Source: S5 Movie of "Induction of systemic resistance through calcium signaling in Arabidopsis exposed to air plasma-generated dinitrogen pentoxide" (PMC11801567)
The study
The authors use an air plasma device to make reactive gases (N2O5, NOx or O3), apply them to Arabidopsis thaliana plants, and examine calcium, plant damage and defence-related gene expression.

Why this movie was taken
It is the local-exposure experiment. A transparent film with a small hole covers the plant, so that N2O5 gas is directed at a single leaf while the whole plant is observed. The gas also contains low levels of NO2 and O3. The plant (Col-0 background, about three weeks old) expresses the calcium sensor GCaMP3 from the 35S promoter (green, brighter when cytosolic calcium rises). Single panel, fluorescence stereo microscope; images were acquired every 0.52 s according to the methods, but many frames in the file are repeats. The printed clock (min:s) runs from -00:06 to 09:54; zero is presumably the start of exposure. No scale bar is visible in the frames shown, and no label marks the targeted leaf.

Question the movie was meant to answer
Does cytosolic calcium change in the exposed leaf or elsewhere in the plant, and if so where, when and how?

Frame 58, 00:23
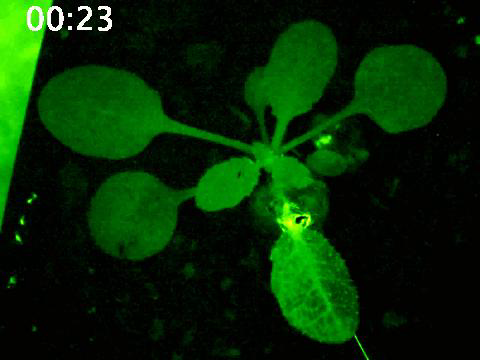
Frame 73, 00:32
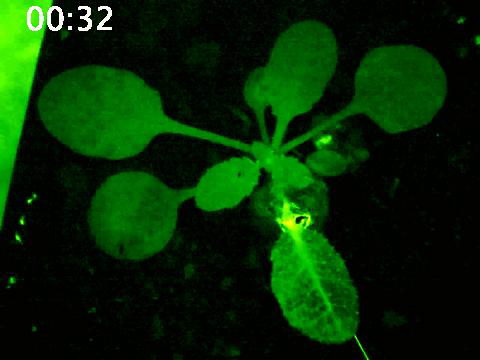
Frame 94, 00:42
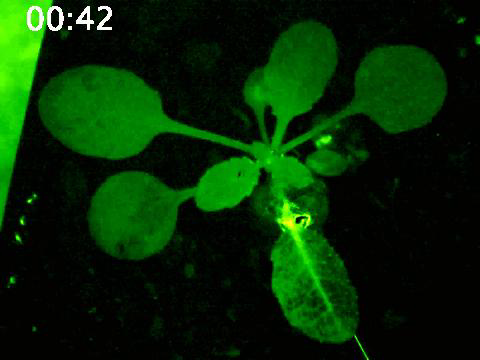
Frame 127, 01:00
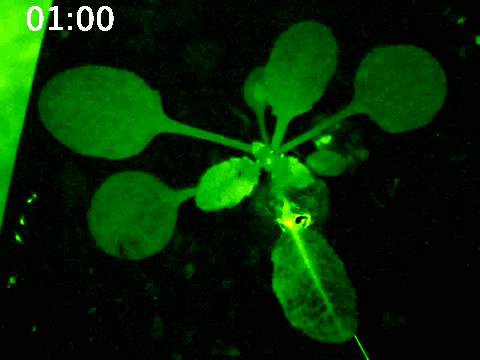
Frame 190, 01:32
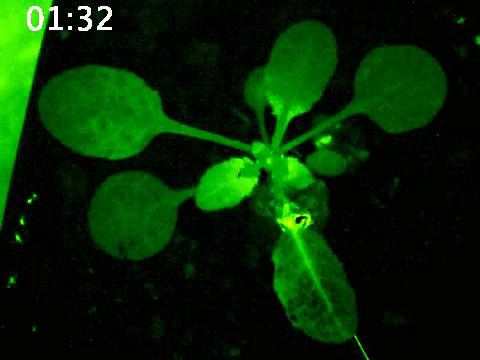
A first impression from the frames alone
Tissue that went dark below rest later regains signal, so the early darkening may be reversible. The frames show that the first half to fire is darker than before exposure by about 28 s and stays dark past 02:11. Between about 02:28 and 03:29 the signal between veins returns and the two half-blades become nearly alike. Dead or leaking cells should not regain cytosolic sensor signal. Established knowledge: GCaMP dims in acid. Inference: N2O5-derived nitric acid may acidify the cytosol first where entry is fastest, and cells then recover pH, so the apparent end of the calcium rise there could be partly a pH event. The blade narrows in the same period, so thicker or tilted tissue could add brightness. Later, dark islands return between veins, perhaps as a second and different process.

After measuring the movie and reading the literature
Darkened leaf patches brighten again after gas exposure
In the one leaf filmed under direct gas exposure, tissue between the veins that flashed and then went dark brightened again about two and a half to three and a half minutes after exposure began, so the darkening was not permanent there; whether this was a second calcium rise, recovery from acid, or a change in leaf optics was not tested.

When one Arabidopsis leaf is hit directly by N2O5 gas, its blade does not respond as a unit. The right half reaches half-peak at 8 s, the left at 14 s. Tissue that fires first is darkest a minute later (rho 0.87), while the midrib stays at twice rest or more. Is this darkening reversible?

The cause cannot be settled here: no pH, reference or viability channel exists, and only one leaf was filmed this way. What can be counted is the signal. In the left half, 111 of 111 sampled positions in the darkest quartile gain more than x1.2 between 140 and 210 s after correction for narrowing and scene brightness, against 10 of 111 in the brightest quartile. These are two patches, not 111 independent cells. They fall from 1.59 times rest at 28 s to 0.78 at 140 s and reach 1.48 at 300 s; corrected for narrowing, they exceed rest only slightly (1.12 at 210 s). Percentiles that need no tracking agree: in left tip rows the dimmest 5% gain x1.72 and the brightest 5% x0.99. Narrowing of the whole half, lamp drift or tracking error does not explain that difference.

The right half is less clear. Its tip gains about x1.27 at every percentile, its base little, and it folds strongly, so geometry or optics may account for much of it. The claim that it fell below rest is also weak: at 28 s its median is 0.99, and an unexposed leaf dims to 0.81 by 140 s. A third of 135 right-half positions with ordinary starting brightness lie below the unexposed range at 140 s and none at 210 s; on the left at most 3% ever do.

None of the four other movies shows a comparable regain. Ozone leaves go dark and do not recover; whole-body N2O5 regions never fall below rest. The paper's close-up shows islands still dark at 300 s.

I favour a second calcium rise in left-half tissue that had returned to about rest and kept its sensor, at about even odds. Optical or water change is a serious rival. Acid quenching, the first reader's idea, remains possible mainly on the right: N2O5 forms nitric acid in water and GCaMP dims in acid (established knowledge). But recovery is strongest where no quenching is needed.

The paper plots the whole-region dip and second rise in Fig 4C and 4E and does not discuss it. What is added is its location, its survival of correction and its link to firing order. A cytosolic pH sensor with a ratiometric calcium sensor, on several leaves, would decide.

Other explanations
1. Optical or water change (folding, turgor loss, water-soaking then re-drying), about 30%. For: area falls steadily and the right half folds most; the right tip gains uniformly by about x1.27 at all percentiles, as a tilt or illumination change would give; right base rows gain little once corrected. Against: left dark and bright tissue share one width change but gain x1.52 and x0.96; area shrinks smoothly while the gain is confined to about 150-220 s. Local water-soaking inside islands is not excluded.
2. Acid quenching then pH recovery (first reader), about 15%. For: N2O5 becomes nitric acid in water (PMC9231731); GCaMP dims in acid (established knowledge); firing order predicts later darkness (rho 0.87); up to 33% of 135 ordinary-F0 right positions dip below unexposed tissue and none do at 210 s. Against: at 28 s only 5% do; the strongest recovery is on the left, where at most 3% ever dip; a signal that starts sooner and ends sooner gives the same correlation; no pH data.
3. Lasting leakage or death of the darkened cells, about 5% for the left patches, open for the right core, whose width-corrected signal never regains F0. Ozone shows that lasting loss looks different.
4. Lamp, display or tracking error, about 5%: references change by 3-6%, the midrib does not follow, and percentiles without tracking agree.

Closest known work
Nearest: PMC11801567 (opened; source) plots the whole-ROI dip and second rise from this movie. What is left as new is only where it sits (interveinal left-half patches toward the tip, not the midrib), that it survives width and brightness correction, and its link to firing order.
PMC8622995 (opened in passages): plasma-activated water gives rapid, sustained calcium in Arabidopsis seedlings (aequorin), without cell death in cultured cells; same kind of chemistry; differs in liquid, whole seedlings, no islands.
PMC9231731 (opened in passages): N2O5 becomes nitric acid in water, effects on plants unknown; up to 30 s at 5 cm no visible change, 40 s injured leaves; no calcium or pH imaging.
PMC10582025 (opened in passages): airborne aldehydes raise GCaMP3 signal in guard then mesophyll cells; no reversible darkening in the passages read.
PMC11548685 (opened in passages): acid raises calcium over hours; different time scale.
PMC10286661 (abstract only): two-phase calcium signature to extracellular ATP in roots; two-phase signals are a known kind.
Searches for N2O5 or NO2 cytosolic acidification and ozone two-phase calcium gave no direct match; they cover titles and abstracts of open papers only.

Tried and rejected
Whole-leaf mean and integral: mixes halves and curling; its integral rises only from 578 to about 658 (thousands), a x1.14 gain, then falls. Fixed-row halves: kept for area. Automated block screen: rejected because it flagged 402 dry-air blocks and cannot discriminate. Darkest right-half quartile as proof of below-rest signal: biased, since it began bright; replaced by ordinary-F0 positions. First mask of the unexposed leaf included background; replaced. Tracking error mixing dark with bright tissue, which would raise dark and lower bright points: tested with position-free percentiles and rejected for the left half. Results against my reading: 0 of 4 other movies repeat it; S2 Fig islands still dark at 300 s; right-half gain uniform; width-corrected right core never regains F0; width-corrected left islands barely exceed F0. Debris is dim and display gamma unknown, so ratios are approximate.

